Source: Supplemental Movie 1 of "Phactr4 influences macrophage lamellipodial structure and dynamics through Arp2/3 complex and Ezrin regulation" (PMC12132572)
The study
Phactr4 binds both Protein Phosphatase 1 and monomeric actin. The authors deplete it with siRNA in mouse macrophages and test what it does in membrane protrusion, migration and phagocytosis.

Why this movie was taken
It is the random migration assay. Left panel: macrophages given non-targeting control siRNA (siControl). Right panel: macrophages given siRNA against Phactr4 (siPhactr4). The matching figure uses immortalized mouse bone marrow-derived macrophages on glass coated with 1 µg/mL fibronectin, with no directional cue described. The frames are grey relief-contrast images, taken with a 20x objective; no fluorescent marker is seen in the first and last frames, although the cells were also loaded with an orange membrane dye for tracking. The methods give one image every 10 min for at least 16 h; the 97 frames fit 16 h, but no clock is printed. Scale bar 50 µm.

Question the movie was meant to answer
Does depleting Phactr4 change how macrophages move over time, in speed, distance or persistence of direction, and how do the shapes of the cells compare?

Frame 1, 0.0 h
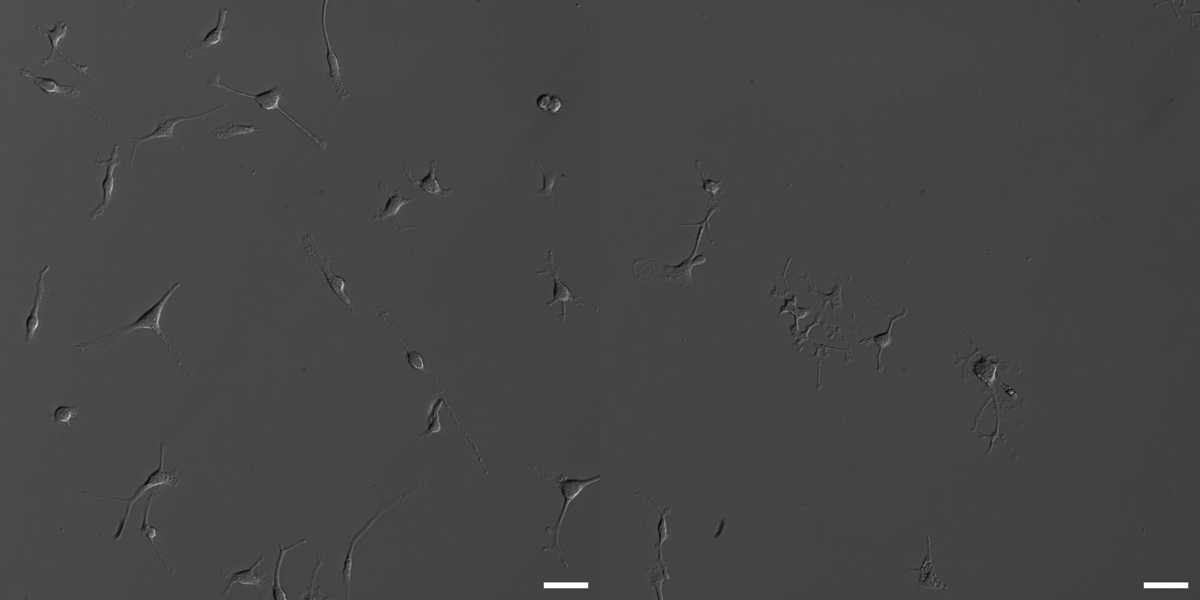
Mouse macrophages crawl here on fibronectin, which they grip through integrins. Branched actin networks push the leading edge forward, while myosin contraction and adhesion release bring up the cell body and rear. With no directional cue described, each cell must set and keep its own axis, so persistence depends on how well one front wins over its competitors. Phactr4 could link the actin monomer pool to this machinery: in related work, free G-actin competes with PP1 for Phactr proteins, and in enteric neural crest cells Phactr4 acts through PP1, integrin signalling and cofilin to support directed migration. The knockdown asks whether macrophages need it too.

At the start, control macrophages are already attached and polarized. Many are spindle-shaped or three-armed, with long, slender extensions ending in small, ruffled or spread tips; the three-armed cells probably have several adhesions or fronts under tension. A few are round, and one tight pair may be finishing division. Phactr4-depleted cells also adhere and extend processes, but several carry numerous thin, crooked, branching arms, especially in the central cluster, which suggests poorly resolved protrusion or retraction. They are sparser, which could reflect seeding, survival or field choice. One frame cannot show speed or persistence.

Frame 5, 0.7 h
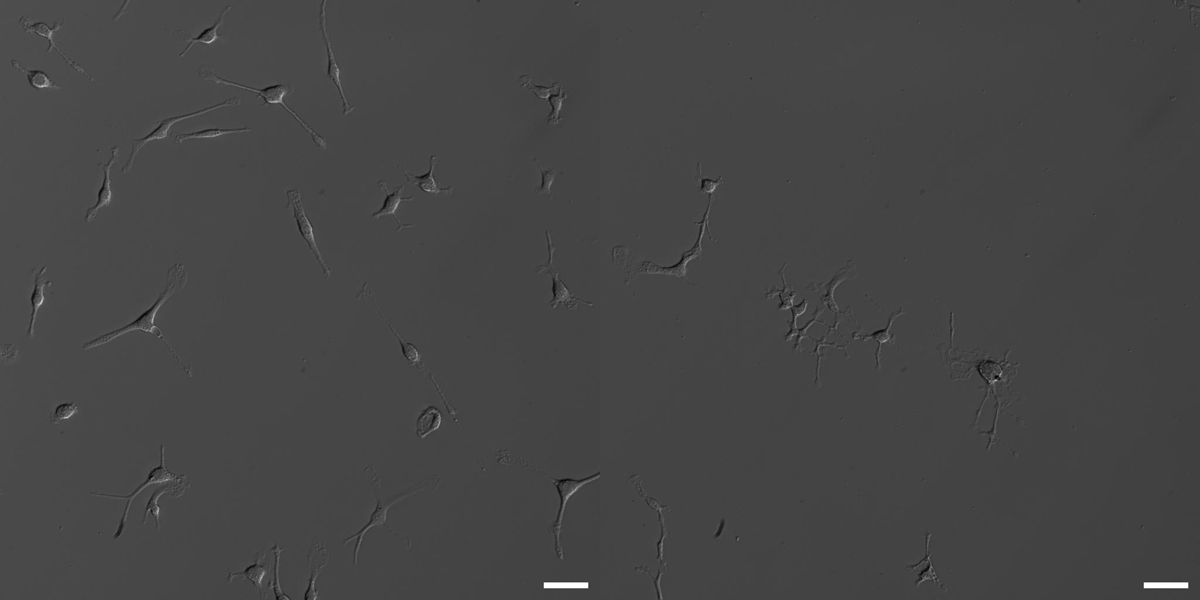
Control macrophages are turning protrusion into displacement, though unevenly from cell to cell. The central spindle cell leads with a broad, ruffled front and carries its body about 60–70 µm in 40 min, its rear following, so protrusion and rear release are probably well coupled. The three-armed cell barely moves. One arm's spread tip tapers while another fans out after 0.3 h, which fits competing fronts sharing limited actin or membrane tension. The tight pair separates and both cells begin spreading by 0.7 h, supporting the earlier reading of late division.

Phactr4-depleted cells still protrude, and at least one also travels. A slender cell toward the lower left moves its body about 30 µm behind a ruffled tip while its long tail lags. The flattened cell at the lower end of the upper pair extends a thin tip; a branched strand still joins it to its rounded neighbour, which stays put. The large cell spreads ruffled flaps with little body movement, and the central cluster reshapes its arms with little net travel. So actin-driven extension persists, and translocation varies among these few cells. A small round object is drawn onto the large cell, but attachment and engulfment cannot be distinguished.

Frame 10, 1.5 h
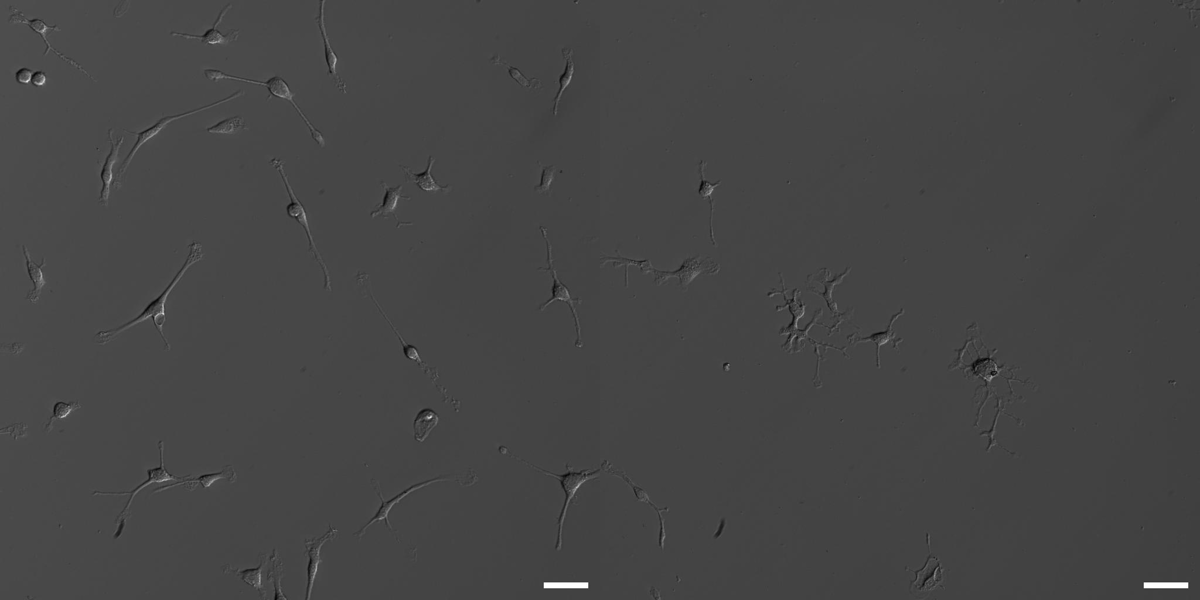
Control macrophages keep remodelling their axes, and directional runs prove temporary. In the central spindle cell, the broad front splits into two lobes around 1.0 h and then narrows. The body moves only about 20 µm and rounds up between two long arms with spread tips, probably because opposing adhesions now balance. The three-armed cell pulls in its slender third arm and fans out another tip by 1.3 h, so retraction simplifies its shape without much travel. The upper-left cell rounds by 0.8 h and divides into two round daughters by 1.2 h, so part of this rounding is mitotic, not failed adhesion.

In the Phactr4-depleted field, the upper pair parts: the joining strand breaks between 0.8 and 1.0 h, and its two halves have different fates. The rounded cell keeps one straight, thin process and stays put, while the flattened cell draws its side back in and fans it out again as a ruffled edge. The cluster and the large cell still rework branched arms almost in place, although the slender depleted cell toward the lower left advances another 15 µm or so.

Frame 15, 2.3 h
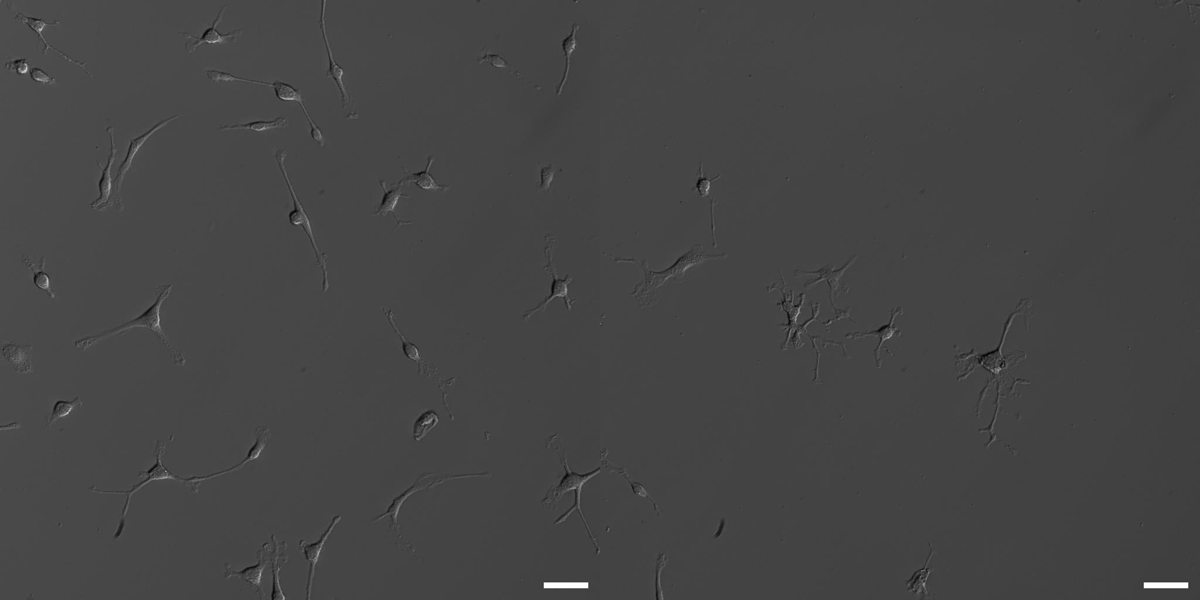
Control macrophages now show that breaking an adhesion can reshape a cell as much as building a front. The long curved cell holds its upper arm until about 2.0 h, then shortens it by some 50 µm within 10 min, a jump that fits sudden release of an adhesion under myosin tension. In the three-armed cell, the upper arm loses its spread tip and shortens while the left tip fans out by 1.8 h and the slender third arm by 2.2 h, strengthening the competing-fronts idea. The central spindle cell stays nearly stalled. At lower left, one cell travels about 60 µm along a lengthening tether, either its own tail or a link to its neighbour. One recent daughter respreads by 2.3 h, ahead of its sister.

The large Phactr4-depleted cell grows an arm by sending a front out without following it: a broad, thin sheet forms beside the body by 1.7 h and moves outward, leaving a thick stalk behind it, while the body barely shifts and the lower branches persist. Translocation rather than protrusion is therefore the likely limit there. Rear release is not generally lost, because the slender cell toward the lower left pulls in about 35 µm of tail by 2.0 h.

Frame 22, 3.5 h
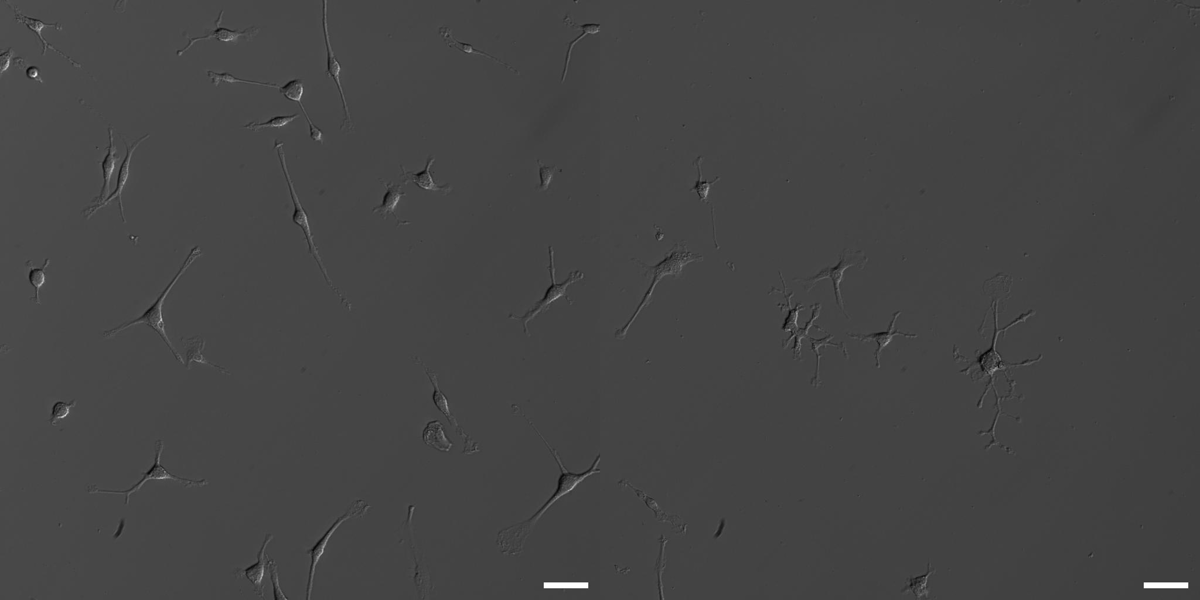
Control macrophages convert released tails into fast travel. The lower-left cell parts from its neighbour by 2.5 h and pulls in its tail by 2.7 h, then its compact body covers roughly 100 µm in 50 min, so the tether had probably been holding it back. By 3.5 h it meets the three-armed cell's lower arm, which shortens; contact may have triggered that, but one encounter cannot show it. In that three-armed cell the left arm shrinks as the upper arm lengthens, again fitting competing fronts. The long curved cell loses its trailing arm between 2.7 and 3.0 h and reorients.

Phactr4-depleted cells can also resolve an axis: the flattened left cell turns its ragged end into one tapered tail behind a ruffled front by 3.5 h, yet its body barely advances. The large cell repeats its earlier pattern. A second thin sheet forms beside the first arm by 2.8 h and moves out some 70–80 µm by 3.5 h, again leaving a straight stalk instead of drawing the body along. The first arm thins and bends, but its tip stays at the same place. Fronts clearly form and advance; coupling them to the body, or releasing old adhesions, may be what limits travel.

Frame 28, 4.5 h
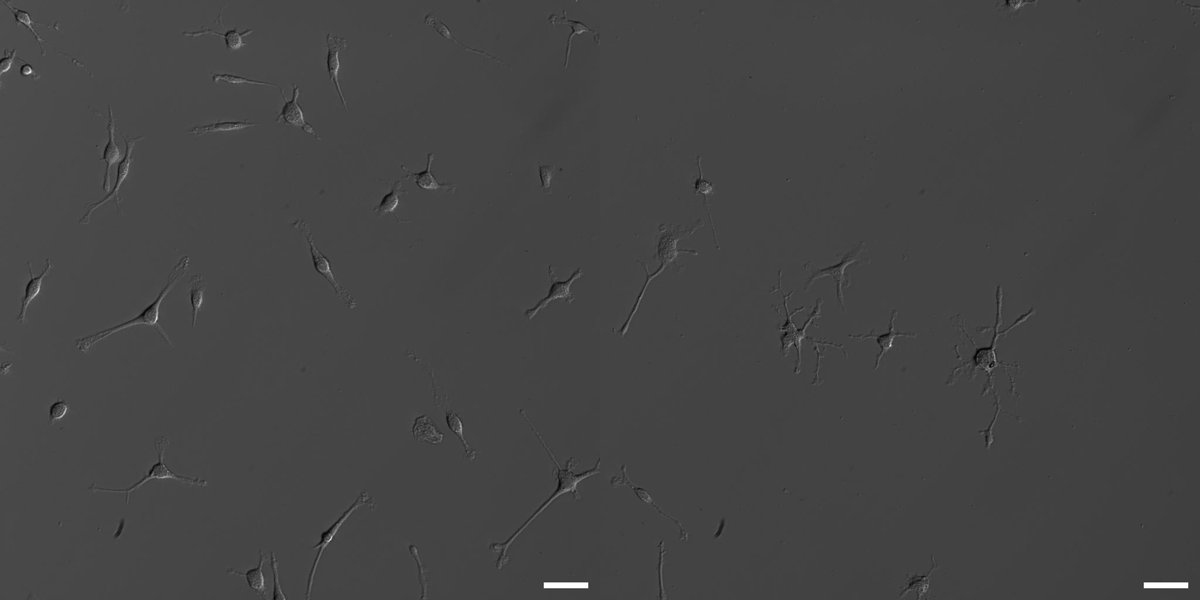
Control macrophages break stalemates between arms by letting one adhesion go. The central spindle cell, stalled since about 1.5 h, shortens its long upper arm from 4.0 h while its body advances roughly 50–60 µm, as expected if rear detachment had been limiting. In the three-armed cell, the left tip fans out by 4.0 h as the upper tip tapers; the upper tip then respreads, so dominance still alternates. Its lower arm remains extended beside the visiting cell until 4.3 h, weakening my idea that contact triggered retraction. That visitor slows and forks there, then lets its tail go and moves on as a compact cell behind a ruffled front by 4.5 h.

The left Phactr4-depleted macrophage spreads a broad ruffled front, yet its long tail stays anchored and its body shifts little. The large cell loses a side arm and keeps straight upper arms over a nearly fixed body. Both cells protrude, and the first is clearly polarized, so poor rear release or contractile coupling is a plausible limit, though myosin and adhesions are not visible here.

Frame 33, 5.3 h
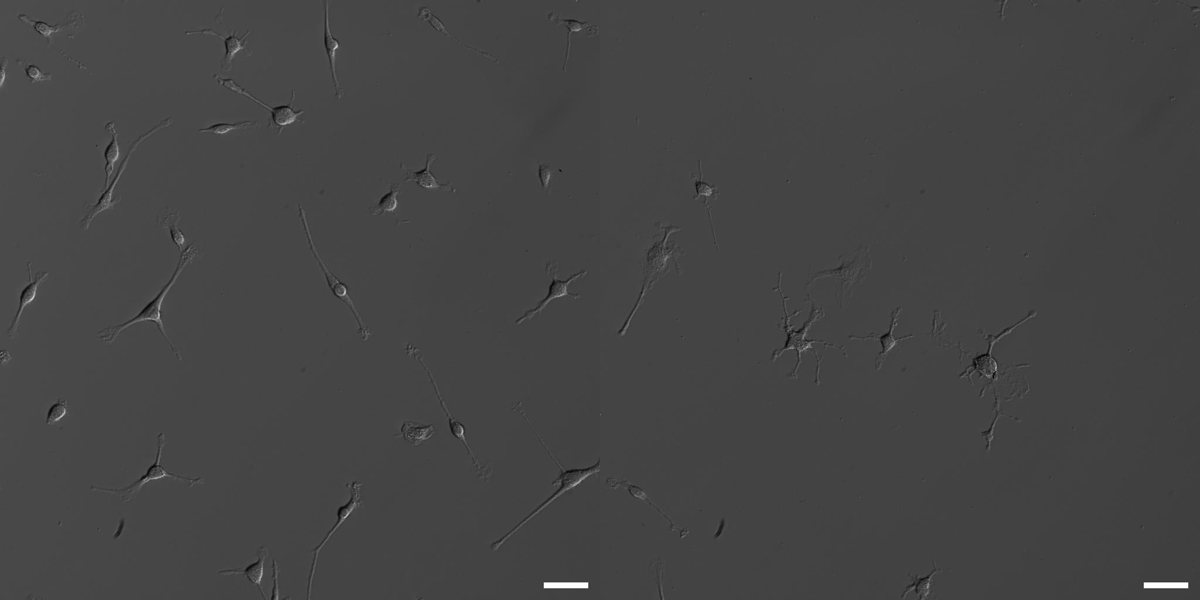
Control macrophages can renew one front without settling a lasting axis. The compact visitor leads with a ruffled fan along the three-armed cell's upper arm, passes its tip by 5.2 h and covers about 70 µm, so its pause beside that cell only interrupted its travel. The three-armed cell's left arm loses its spread tip, shortens, then fans out again by 5.3 h while its lower arm lengthens. In the central spindle cell, the body moves roughly 35 µm toward its lower end, but its upper arm re-extends, restoring two-ended competition.

The large Phactr4-depleted cell loses its straight uppermost arm by 4.8 h, yet its body shifts only about 10 µm. This weakens a simple failure to detach: the many remaining branches may hold the body, or contraction may be poorly transmitted to it. A new thin sheet spreads below it by 5.3 h. The left cell's broad front narrows while its tail stays anchored, so its polarity has not become travel.

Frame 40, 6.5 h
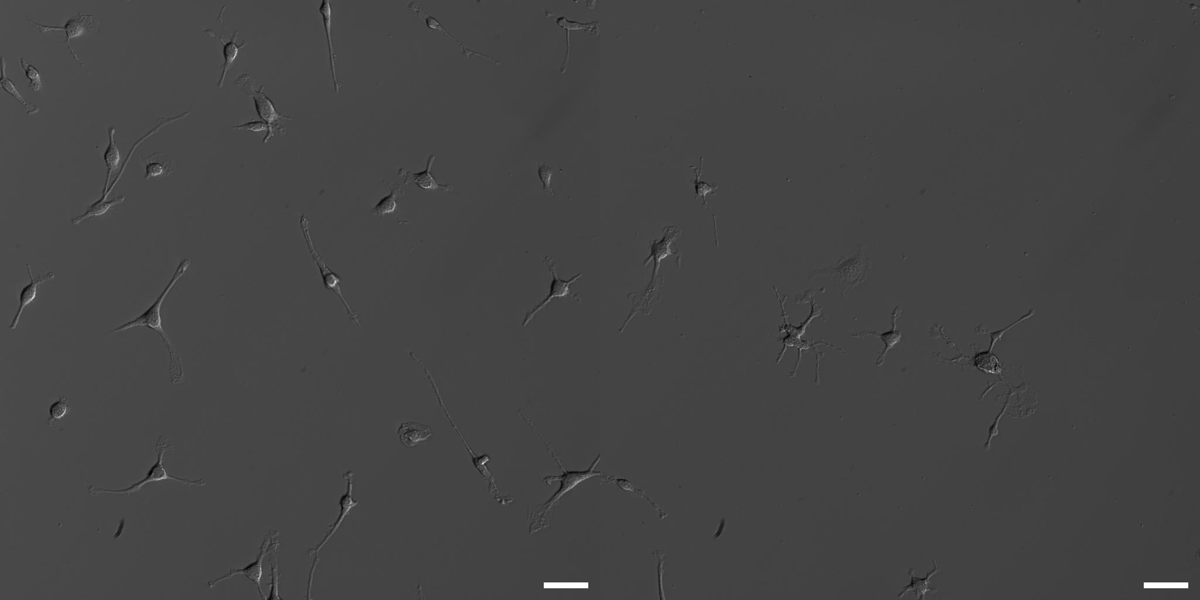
Control macrophages show that tail retraction and travel are separable. The compact visitor leaves the three-armed cell and covers about 85 µm by 6.0 h, then rounds and stalls near the long curved cell. By contrast, a spindle cell in the lower part of the field moves its body about 45 µm behind its lower front while its upper arm stays anchored and stretches, so rear release is not always required first. The large cell near the lower edge pulls in most of a long arm between 5.5 and 6.0 h, then fans out again on that side. In the three-armed cell, the lower tip spreads while the left arm shortens, again fitting competing fronts.

The left Phactr4-depleted cell loses its broad front and gathers into a compact body without advancing. Its tail stays attached but is no longer passive: ruffled lobes spread along the shaft from 5.8 h and merge into a sheet by 6.5 h, so a rival front is opening at the rear. The large cell keeps a thin sheet below it through this hour, yet it and the cluster remain nearly in place. Another depleted cell, toward the lower left, shortens its tail by about 30 µm and moves roughly 15 µm, so a complete block of rear retraction is unlikely; unstable fronts may also limit travel.

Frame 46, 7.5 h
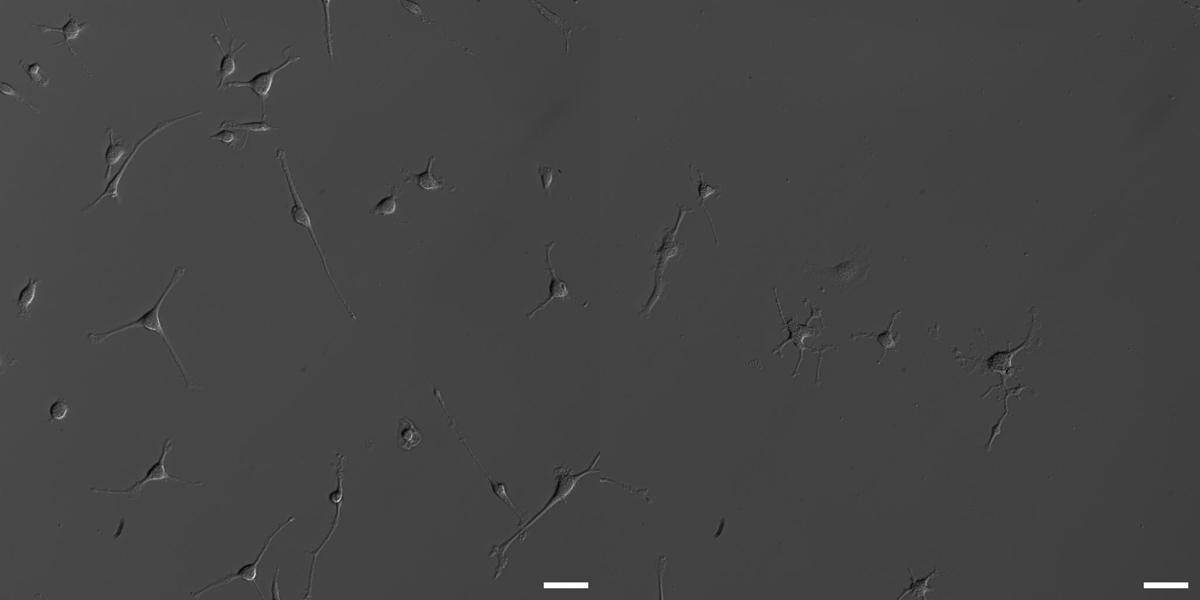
Control macrophages convert asymmetry into travel when the rear yields while the front holds. The central spindle cell pulls in its lower arm by 6.8 h and carries its body about 80 µm by 7.5 h behind a spread upper tip. A new lower arm shoots out by 7.2 h with a fanned end, so actin protrusion can probably restart at the former rear within minutes. The compact visitor also resumes, covering about 85 µm to a neighbouring cell, so its stall was only a pause. The three-armed cell keeps its body fixed as its arms straighten, fitting balanced tension; several other controls also barely move.

The left Phactr4-depleted cell lets go its tail end by 6.8 h, and its two opposite sheets resolve into two thicker, opposed arms, but it advances only about 10 µm. The large cell sends another thin sheet out along its anchored upper arm from 6.8 h and shifts roughly 15 µm, while the cluster stays put. Another depleted cell slides its body to the field's left edge and mostly out of view by about 7.2 h behind a long tail, then pulls in about 35 µm of that tail by 7.5 h and ruffles its end. Body translocation and rear retraction are therefore not abolished.

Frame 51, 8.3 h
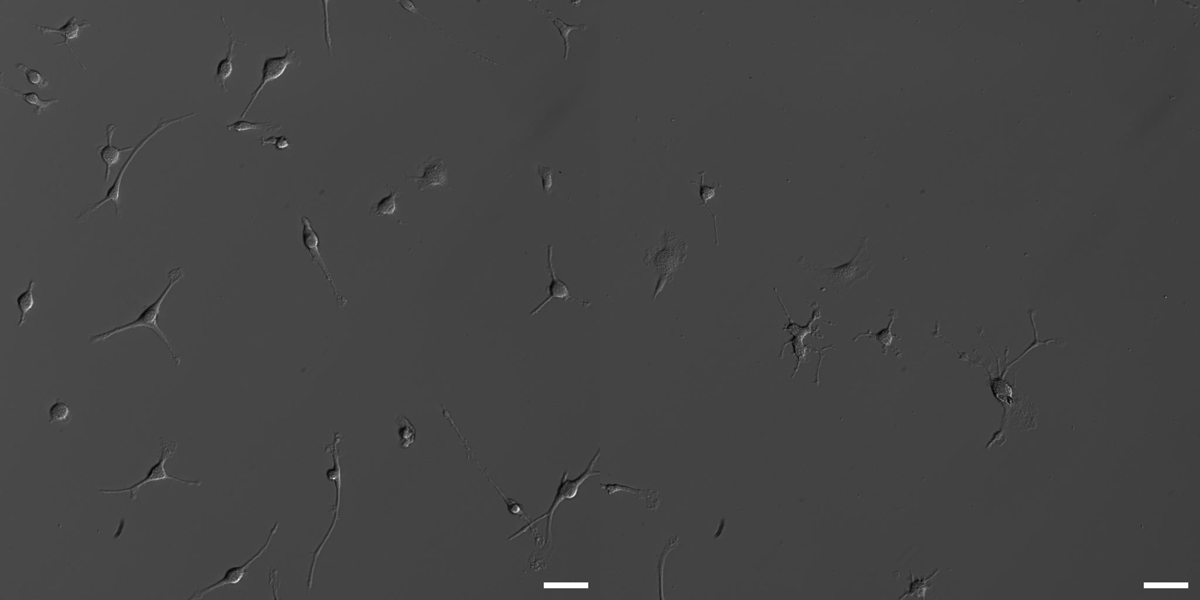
Control macrophages reverse direction when the leading arm gives way. The central spindle cell stops following its upper front: the compact visitor reaches that tip by 7.8 h, the tip yields after 8.0 h and the arm shortens by about 50 µm between 8.2 and 8.3 h, as the body shifts toward the lower arm. Such a jump fits abrupt adhesion loss under myosin tension; contact may have triggered it, but one encounter cannot show that. The three-armed cell withdraws its lower arm by 7.8 h, then partly re-extends it with a spread tip as its left tip tapers, again fitting competing fronts.

The large Phactr4-depleted cell finally moves its body about 30 µm, following a thin sheet that spreads over its lower branches from 7.8 h as those branches simplify; its upper arm stretches and forks behind it. A sheet next to the body can therefore draw the body along. The left cell spreads broadly and shortens its tail by some 20 µm, yet barely advances. The depleted cell at the left edge reverses: the end of its old tail fans into a broad front and the body comes back into view by 8.3 h.

